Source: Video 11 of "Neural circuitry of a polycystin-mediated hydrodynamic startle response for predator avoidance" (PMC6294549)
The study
The authors examine how planktonic 3-day-old (nectochaete) larvae respond to water vibrations, using behavioural recordings, calcium imaging, mutants and reconstruction of neurons and muscles from serial electron microscopy.

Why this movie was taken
To look at muscles in a living larva during a startle response, for comparison with the muscle groups in the reconstruction. The larva expresses two reporters ubiquitously from injected mRNA: Palmi-tdTomato (magenta, a reference signal for morphology) and GCaMP6s (green, brighter when calcium rises). Larvae in these experiments were glued down and stimulated from the anterior with a vibrating filament; no anaesthetic was used for muscle imaging. In the opening frame, arrows labelled MUS long mark longitudinal muscles on the left and right. The last frame is a different, unlabelled view, so the file probably joins several clips; many frames are repeats. Scale bar 20 µm in the opening view. No clock is printed, and the frame interval and stimulus time are not stated for this movie.

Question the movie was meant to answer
Do the muscles change in calcium signal or shape during the response, and if so which ones, where and when?

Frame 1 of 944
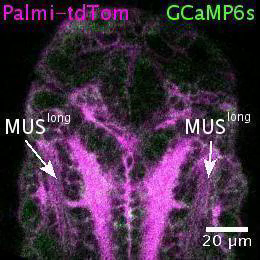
This is the head and anterior trunk of a three-day-old Platynereis larva, head end leading, whose body-wall muscles can shorten the trunk or move its parapodia when motor neurons excite them. Palmitoylated tdTomato inserts into membranes, so it shines most where membrane is densely packed: the two thick tracts flanking the midline are most probably the neurite bundles of the ventral nerve cord, with slender side branches that look like segmental nerves. Lateral to them lie the labelled longitudinal muscles, faintly striped bundles running along the body axis on each side.

In annelids generally, excitation raises cytosolic calcium in a muscle fibre, calcium drives actin-myosin sliding, and the fibre shortens; GCaMP6s reports that calcium, though it lags and outlasts the fast contraction. Because both reporters are ubiquitous, a signal must be assigned by anatomy. Head vibration should test whether sensory input reaches these muscles, and whether both sides respond together.

For now the muscles appear to be at rest. GCaMP6s is dim throughout, with no longitudinal bundle standing out, and the left and right bundles lie straight in a roughly symmetric trunk. A single frame cannot exclude low muscle tone, but it gives the baseline for calcium and length.

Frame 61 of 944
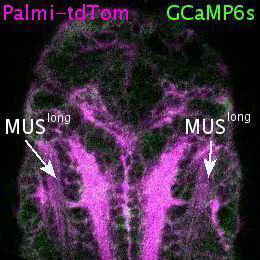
The longitudinal muscles are still in their unstimulated state: GCaMP6s stays dim in the bundles on both sides, with no rise above its starting level. The bundles also stay straight, and the paired nerve branches leaving the cord keep their axial level on the left of the view and shift headward by only 1–1.5 µm on the right. Excitation strong enough for a startle should raise calcium along whole bundles and bring head and trunk landmarks closer together, so the motor output for it has probably not yet been triggered.

What does change is posture, on one side only. The flank on the right of the view settles inward by about 3 µm, mostly in one early step after which it stays put, while the opposite flank hardly moves. Its muscle bundle looks patchier and membranes inside the head fade or reshape, which fits tissue tilting through the thin optical section better than contraction. In this unanaesthetised, glued larva, a brief weak twitch or passive settling could cause that small roll; the calcium signal does not separate them.

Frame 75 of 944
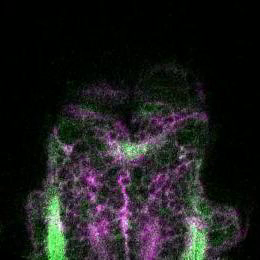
The longitudinal muscles are now strongly active on both sides, and the larva has shortened. GCaMP6s is bright along each lateral bundle while Palmi-tdTomato has dimmed across the trunk, so denser packing or a focus shift alone is a poor explanation; calcium has very probably risen in the fibres. The head has been drawn back toward the trunk and the front of the midline tract has moved tailward with it. A parapodium-like lobe now stands out from each flank, probably through parapodial muscles or body-fluid pressure; neither lobe lights up like the bundles.

Near-synchronous bilateral drive from motor neurons would explain a straight contraction rather than a bend. The left-of-view bundle lights up further forward, but the nerve cord has largely left the section, so tilt could explain that. A midline patch behind the head also brightens; it could be muscle or neuropil. The onset and the order of calcium and shortening are not resolved here.

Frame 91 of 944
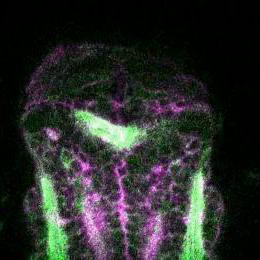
The longitudinal muscles stay active on both sides while a second contractile element appears to join them. GCaMP6s remains bright along both bundles, and the right-of-view bundle now lights up almost as far forward as its partner. This supports tilt, rather than one-sided drive, as the cause of the earlier asymmetry.

The midline patch behind the head has become a bright, sharply bounded strap running obliquely from one side to just past the midline. That shape favours muscle over neuropil, possibly transverse or oblique fibres or pharyngeal muscle. Its calcium has probably risen, although more of it may also have entered the section. Its one-sided extent could likewise be sectional.

The head already comes forward again: its front edge has advanced by about 11 µm, it looks broader and fuller, and the right-of-view parapodial lobe lies closer to the flank. The larva is therefore probably relaxing while GCaMP6s, a slow reporter, still holds or even rises in the muscles. Head tissue tilting back into the section could account for part of this advance. The lobes themselves remain dim.

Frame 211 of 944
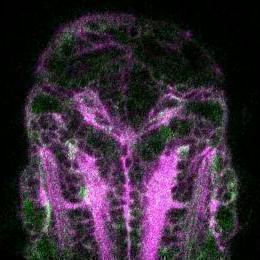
The longitudinal muscles are relaxing as their calcium falls, and the larva goes on lengthening. GCaMP6s fades on both sides while striped Palmi-tdTomato bundles remain in place, so the loss is not simply muscle leaving the section. The inner fibres dim first; a thin outer strip lasts longer, especially on the left of the view, perhaps because those fibres were driven harder or longer. The head-side half of that strip then vanishes in one late step, as the tissue shifts forward by about 1 µm and the strip's membrane signal drops too, so this last loss is at least partly muscle leaving the section.

The head keeps moving forward while the bundles are still bright, then slows. Force therefore probably drops before the slow GCaMP6s signal does, with body-fluid pressure and elastic tissue re-extending the head. The nerve cord and its side branches return to view, consistent with the body settling back.

The midline strap proves to be a two-armed V, so its earlier one-sidedness was largely sectional. Its calcium signal also decays, the right-of-view arm last, leaving membrane-rich arms; muscle remains likely, though not proven. Paired rounded profiles beside the front of the cord hold GCaMP6s longer, then dim; they could be cell bodies or cross-cut muscle.

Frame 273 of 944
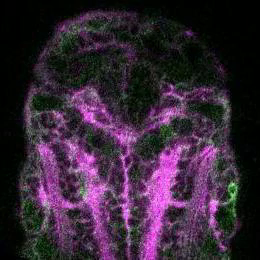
The longitudinal muscles have essentially returned to rest: the striped bundles carry no residual GCaMP6s, and bundles and side nerves keep nearly the same axial positions. The last bright remnant on the left of the view is a short curved strip along the inner wall of the parapodial lobe, tailward of the side nerve. It continues the line of the earlier outer muscle strip, but could belong to the base of the parapodium instead. It fades steadily and is almost gone, so calcium clearance finishes after most of the re-lengthening is over. The arms of the midline V and the right-of-view profile beside the cord also lose their residual signal.

A different calcium event now builds in the right-of-view parapodial lobe. A small ring-like profile at its outer edge brightens gradually, and the signal then extends tailward along the margin. Palmi-tdTomato does not rise with it and the section hardly moves, so a real calcium increase is likely, though slight tilt could contribute. It has no partner on the other side and the lobe shows no clear movement, so this looks unlike the synchronous muscle response. An epidermal, gland or ciliated cell is possible, as is a cross-cut parapodial muscle; a link to the startle is unproven.

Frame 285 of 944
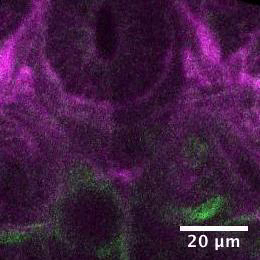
The recovery of the longitudinal muscles cannot be followed further. The anatomy changes completely, so this is almost certainly a new clip at another depth, and the fate of the calcium event in the parapodial lobe stays unknown.

The tissue here looks gut-associated. A rounded organ with a slit-like lumen, bounded by Palmi-tdTomato-rich membrane, is probably the stomodeum (developing pharynx). A large dark sphere behind it could be a yolk- or lipid-filled macromere. Membrane-rich bands on either side of the pharynx fit obliquely running muscle or nerve.

GCaMP6s is strongest in one spindle-shaped profile, roughly 10 µm long, lateral to the midline, and weaker in thin strands running across both flanks. Their shape suggests transverse, oblique or parapodial muscle cut along its length, though gland or other cells are possible. Without earlier frames of this section, high signal need not mean a startle response; this is only a reference point for later calcium and movement.

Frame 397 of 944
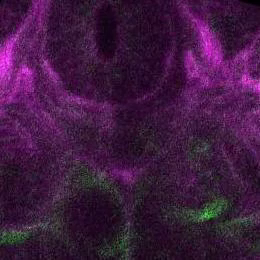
The tissue around the pharynx stays in a quiet, unstimulated-looking state, giving this section the baseline it lacked. The spindle-shaped cell holds a high GCaMP6s signal for most of the interval, then dims modestly, and its bright part narrows as it drifts outward; the thin strands on both flanks stay dim. Such a long plateau argues against a startle transient already decaying, although the frame rate may differ between clips. Persistently raised calcium, tonic muscle activity or simply more reporter in that cell would all fit, and the late dimming may only be the cell leaving the section. The faint rim around the large dark sphere is steady, consistent with a thin layer of cytoplasm around stored yolk or lipid.

The membrane-rich bands beside the pharynx do not light up with GCaMP6s or measurably shorten, and the lumen stays open. The spindle creeps outward by about 1 µm, while the opposite flank hardly moves. Without a matching calcium rise, this is probably slow settling or a slight roll of the glued larva, rather than startle contraction.

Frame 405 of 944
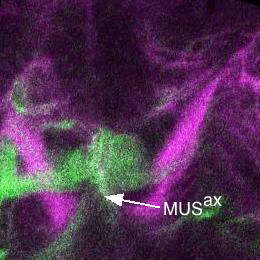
The axochord, labelled MUS ax, now carries strong GCaMP6s signal, and the tissue around it has shifted abruptly. In other work on Platynereis it is a contractile longitudinal muscle of the ventral midline, lying between nerve cord and gut. Here it is a narrow strip beside rounded, equally active-looking tissue, with a brighter band crossing toward the left-of-view flank. That band is probably transverse, oblique or parapodial muscle.

The right-of-view margin and the spindle-shaped cell stay nearly in place, so this is the same clip and probably a startle contraction. The pharyngeal lumen and dark sphere are lost from view while two thick membrane-rich bands converge toward the midline, perhaps the nerve connectives around the pharynx. Tissue therefore moved through the section; new structures account for part of the brightness, but a calcium rise is likely. The spindle does not brighten, so not every GCaMP6s-bright cell joins in. Whether calcium preceded movement is not resolved.

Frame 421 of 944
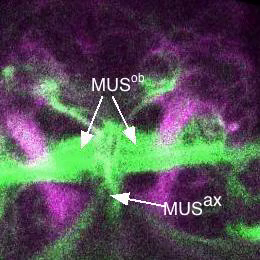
The oblique muscles (MUS ob) are now active on both sides of the axochord. The rounded tissue flanking the axochord at the last note is therefore best read as their inner ends, and the band crossing the left-of-view flank as part of the same system. GCaMP6s now fills a nearly continuous muscle band from flank to flank, while the axochord brightens and can be followed further tailward. In other work on Platynereis, ventral oblique muscles attach to the axochord, so bilateral shortening would pull the flanks or parapodial bases toward the ventral midline.

Two slender strands diverge forward from the midline and brighten too; the right-of-view one was already faintly present, which favours a real calcium rise. They resemble the V in the first clip and strengthen its reading as muscle.

The right-of-view membrane-rich tract has shifted and is crossed by muscle, so section movement contributes to the apparent left-then-right recruitment. Shortening of the obliques themselves cannot be measured here.

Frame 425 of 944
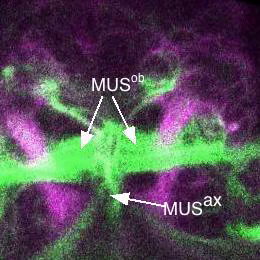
The oblique muscles and axochord show no further change: GCaMP6s stays high from flank to flank, and neither the muscles nor the surrounding tissue move. Even the fine grain of the signal is the same, so this is most probably one recorded moment repeated. It therefore cannot be read as a sustained contraction or a calcium plateau, and it says nothing about whether calcium is still rising or already falling.

The held view does help with the anatomy. Both Palmi-tdTomato-rich tracts continue on the far side of the oblique muscle band, converge tailward toward the midline, and stay free of strong GCaMP6s signal except where they overlap the muscle. This fits nerve connectives joining the ventral cord better than another muscle pair. The strong calcium signal thus belongs mainly to the muscles crossing them, although dim GCaMP6s in the tracts does not rule out brief activity in their axons.

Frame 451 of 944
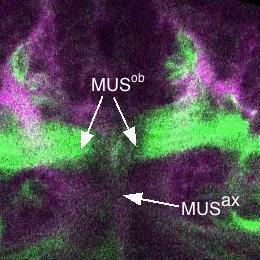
The oblique muscles keep a high calcium signal on both sides while the larva's midline slides through the section. The tissue first shifts a little with the muscle band still continuous. The band then parts abruptly into left and right halves, and the axochord between them fades to a faint trace. Muscle cannot have torn or cleared GCaMP6s so locally; the nearby Palmi-tdTomato tracts also lose their tailward parts and lie farther apart, so the axochord has most probably left the section. Its calcium can no longer be judged.

The tracts' wider spacing fits connectives diverging around the pharynx, so the plane may be returning toward the gut level seen before the startle, perhaps as the body begins to relax. The gap supports paired obliques meeting at the midline. The right-of-view oblique looks thicker and its lengthwise fibres show, but shortening and a changed cut are inseparable here.

The two slender strands lose their midline ends, leaving GCaMP6s-bright curved profiles beside the tracts, so their muscle identity remains unsettled.

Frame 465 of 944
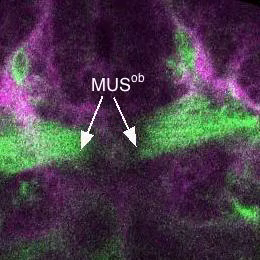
The oblique muscles are probably beginning to relax as their calcium falls. GCaMP6s dims by about a fifth in the inner part of both halves alike, from nearly uniform brightness to a grainier signal, while the neighbouring Palmi-tdTomato tracts stay as bright, so general loss of light or focus is a poor explanation. A bright profile near the right-of-view flank dims by a similar amount and shifts about 3 µm headward. It lies roughly 12 µm lateral to where the spindle-shaped cell sat at rest, so it is probably a different element, perhaps parapodial muscle, and its fall fits the startle muscles.

The right-of-view oblique also changes shape. Its arched, blunt outer part becomes a straighter band tapering toward the flank, while its inner end hardly moves. Re-lengthening as the flank moves back outward would fit, but a changed cut could do the same. The calcium loss is partial, so here too shape may recover before GCaMP6s does.

The axochord's last trace disappears, consistent with its leaving the section. The curved profiles beside the tracts persist, the right-of-view one dimmer. The view was held until an abrupt step, so the speed of relaxation is unknown.

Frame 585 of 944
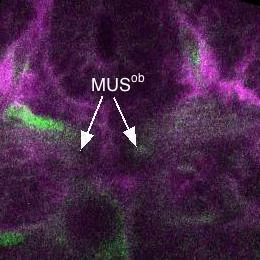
The oblique muscles clear most of their calcium while staying in place. GCaMP6s falls in step on both sides, steeply at first and then in a slow tail, and the right-of-view oblique keeps its outline and lengthwise fibres, so this decay is not muscle leaving the section. The bright profile near the right-of-view flank fades away with them, as expected of another startle muscle. The curved profiles beside the tracts fade on a similar course, which strengthens their reading as muscle. The large dark sphere becomes clear again, consistent with the body settling back as force drops, and a dim spindle-shaped profile returns close to where the resting spindle lay.

Late in the decay, a narrow strip along the head-side edge of the left-of-view oblique lights up abruptly, without a partner opposite, and then brightens further while its visible length grows from about 12 to 18 µm. The tract and membranes around it hardly move and do not brighten, so calcium has probably risen in one fibre or a small group, although a fibre entering the section is not excluded. Such isolated activity is unlike the bilateral startle drive; in other Platynereis larvae held under a coverslip, single muscle groups twitch spontaneously with a GCaMP6s rise (PMC9876572).

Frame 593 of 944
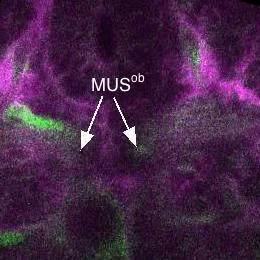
The oblique muscles show no change over this interval. The single GCaMP6s-bright strip on the left of the view, its dim partner opposite and the Palmi-tdTomato tracts all keep the same position, brightness and even fine grain, so this is almost certainly one recorded moment held again. The strip's persistence is therefore not evidence of sustained calcium or a maintained local contraction.

The held view does sharpen where that late signal sits. The strip is brightest near its middle and fades toward both ends, on the inner side into the weak signal near the inner end of the labelled left-of-view oblique. That alignment fits one fibre or a small group within the oblique system, with its ends either leaving the section or holding less calcium. The rest of both obliques stays dim, so the bilateral startle activity has largely ended here. Whether this local activity goes on to shorten the fibre cannot be told from a held view.

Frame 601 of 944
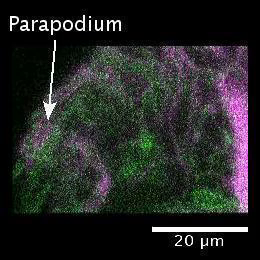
The oblique muscles' last calcium signal cannot be followed further, because the anatomy changes to one flank with a labelled parapodium, almost certainly a new clip. The parapodium is an appendage that muscles at its base and in the trunk can swing or raise. In Platynereis startles, raised parapodia spread the chaetae, probably as a defence.

Here the parapodium lies close against the flank with a smooth outer contour, which suggests it is not raised. The thick tract dense in Palmi-tdTomato on the inner side is probably the ventral nerve cord, and a curved membrane band inside the flank may mark the parapodial base or a chaetal sac.

GCaMP6s is mostly low, with modest patches between parapodium and cord and one beside the cord. These could be cross-cut muscle, but no fibre shape identifies them. The grainy signal would hide small rises, so this frame serves only as a starting posture and calcium level.

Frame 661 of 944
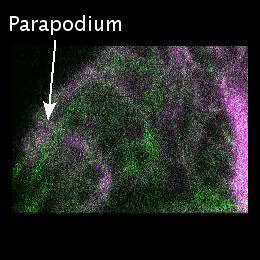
The parapodium is still at rest, and the muscles that would raise it show no startle-like calcium rise. It stays against the flank with a smooth outer contour, and GCaMP6s in the patches between it and the nerve cord varies little beyond the grain. This gives the clip a short baseline rather than a single starting frame, although weak or brief activity could still be hidden.

Late in the interval the tissue shifts slightly, by about 1 µm or less. The patch nearest the parapodial base becomes narrower, the patch beside the cord loses its sharp edge, and a compact Palmi-tdTomato-rich profile appears at the inner side of the parapodium, where the curved membrane band had been more continuous. Several structures change their outline together without brightening, so a small tilt or slow settling through the section is more likely than contraction. The compact profile could be part of a chaetal sac cut at a new level, but its identity is open.

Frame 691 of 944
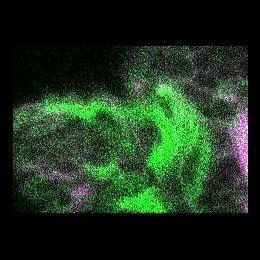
The parapodium is now raised, and muscles along its margins and base are strongly active. It has swung from lying against the flank to projecting almost at right angles to the nerve cord, with a sharp notch ahead of it. GCaMP6s lights its front margin, a shorter rear strip and a thick band across the base, while the interior stays dim. This pattern fits parapodial muscles surrounding a chaetal sac or body cavity. The band alongside the cord is probably longitudinal muscle.

Elevation and raised calcium signal appear together, so their order is unresolved, but GCaMP6s goes on rising in the margins and base after the limb is already up, as expected of a slow reporter. The base muscle thickens and brightens, and the cord-side band curves with its bulge toward the cord. Meanwhile the base and the inner part of the front edge shift headward by about 4 µm, whereas the outer half of that edge stays within 1–2 µm. The trunk may therefore already be re-lengthening beneath a limb that is still raised, although a shifting section could add to the thickness and the displacement. The dim lobes in the first clip may simply have been cut away from these muscles, which makes muscle-driven elevation likelier than fluid pressure alone.

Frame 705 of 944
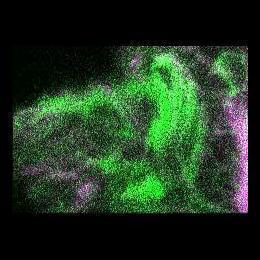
The parapodium is starting to lower, probably as trunk muscle relaxes, while calcium remains high in the muscles at its base. The base muscle, its dark inner gap and a nearby Palmi-tdTomato-rich spot all move further headward together, by about 2–4 µm, whereas the outer part of the parapodium hardly moves. The limb therefore tilts back from its near right angle, and its front margin now slopes tailward toward the tip. Trunk re-lengthening would carry the base forward in this way.

The cord-side band straightens and its bulge toward the cord is reduced, and the kinked front-margin strip becomes smoother. GCaMP6s turns grainier along the front and rear strips but has hardly fallen there and stays strong at the base, so posture again seems to recover before calcium clears. The base muscle itself does not clearly lengthen. A curved profile ahead of the cord brightens as it shifts; it could be active muscle or tissue entering the section.

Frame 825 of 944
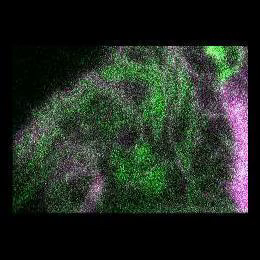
The trunk finishes most of its re-lengthening early, and the parapodium lowers gradually toward the flank as the muscles at its base and margin clear calcium. The base, its dark inner gap and the neighbouring cord are carried headward together by 2–4 µm, nearly all in the first part of the interval, when GCaMP6s in the base muscle is still close to its peak: for the trunk, posture again recovers ahead of reported calcium. The limb itself folds more slowly, its front edge swinging tailward at the tip and the notch opening into an oblique slope, roughly in step with the falling signal. By the end it has covered more than half the way back to its resting angle.

The front-margin strip dims first, close to its resting level, and the base muscle and rear patch keep signal longest. The base muscle narrows as it fades, but its lengthwise fibres remain, so true calcium decay is likely, even though some tissue leaves the section.

The curved profile ahead of the cord instead stays bright. It therefore does not follow the startle decay; tissue that entered the section or a separate, longer activity could explain it.

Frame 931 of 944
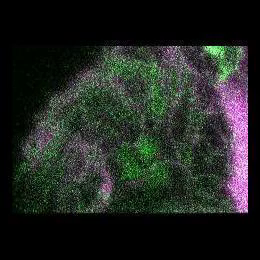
The parapodium completes a slow last phase of folding toward the flank as its base muscle clears most of its remaining calcium. The Palmi-tdTomato-rich strip inside the limb shifts about 2 µm toward the nerve cord and turns from oblique to nearly parallel with it, while the outer margin moves inward. Most of this happens in the first half of the interval, after which the limb keeps its position near the resting posture. The cord itself hardly moves, so this is mainly limb movement, although tilt may add to it. The gradual pace fits elastic tissue and falling residual tension better than a new active stroke.

GCaMP6s fades in the base muscle, leaving a thin strip, and more weakly along the front margin. The earlier lead of posture over calcium thus belongs to the fast return of the trunk; in this folding the two tail off together.

The rear patch shrinks but keeps a bright core. It may be slower to clear calcium or simply hold more reporter, as patches were present at rest. The curved profile ahead of the cord fades only slightly, so it probably is not part of the decaying startle response.

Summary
The startle muscles form an excitable system: motor drive raises calcium, fibres shorten, and the trunk and parapodia change posture. The file joins three clips, timed here by frame number only. Each recorded image is held for about 15 frames, so every onset falls within a single recorded step.

In the first (1 to about 284), the longitudinal muscles are dim at frame 61. By frame 75 GCaMP6s is bright on both sides and the head is drawn back. The head comes forward again from 91, while signal is still spreading, the trunk has re-lengthened by 211, and calcium is nearly cleared by 273.

In the second (285 to about 600), baseline holds to 397. The axochord brightens by 405 and oblique muscles on both sides by 421. The obliques dim from about 465, equally on both sides, and are mostly cleared by 585.

In the third (601 to 944), the parapodium lies against the flank until 661. By 675 it projects almost at right angles with active base and margin muscles, whose GCaMP6s is still brighter by 691. It folds back by 931 near its starting posture. Head and trunk recover ahead of the slow GCaMP6s decay, whereas the parapodium folds roughly in step with it.

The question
Partly answered. The movie clearly shows calcium signal rising in the longitudinal muscles on both sides (61 to 75, 91), the obliques on both sides (397 to 421) and muscles around one parapodium (661 to 675, 691). An axochord rise is likely (405 to 421), although tissue moved through the section. Shape changes are clear for the body: the head retracts and the parapodium rises. Shortening of individual muscles is not cleanly measured, particularly in the obliques.

The order of calcium and movement at onset, and of one muscle group and another, is unresolved, because each onset takes one recorded step, GCaMP6s is slow, the brightest muscle reaches the top of the display range and the groups appear in separate clips. Stimulus time is unmarked, so the link to vibration rests on the background; in the paper's companion movies a wild-type larva raises its parapodia within about 0.2 s of a strong stimulus, whereas a PKD1-1 mutant is shaken but does not.

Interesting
1. Two arms forming a V behind the head gain and lose GCaMP6s with the longitudinal muscles (75 to about 225), and similar strands accompany the obliques (421 to 585). They may be an additional head, lower-lip or pharyngeal startle muscle; lower-lip and cheek muscles with their own motor innervation are known at this stage (PMC9876572). Moderately sure. Phalloidin staining, muscle-specific GCaMP and matching to the reconstruction would test this.

2. Local, one-sided signals appear late: a ring-like profile in a parapodial lobe (building from about 211 to 273) and one strip along the left-of-view oblique (571, brighter at 585). Both brighten without a matching membrane change and with little local movement, so real calcium rises are likely. The first could be gland, epidermal or muscle activity; the second resembles the spontaneous twitches of single muscle groups known in other larvae (PMC9876572). A link of either to the startle is unproven. Volumetric imaging with repeated and sham stimuli would test it.

3. The outer longitudinal fibres keep GCaMP6s longer than the inner ones (121 to 195), suggesting stronger drive or slower clearance; their final loss at 211 coincides with a small tissue shift, so their true decay time is unknown. Low to moderate confidence, from one larva. Single-fibre imaging with a faster indicator, normalised to a reporter filling the cytoplasm, would test it.

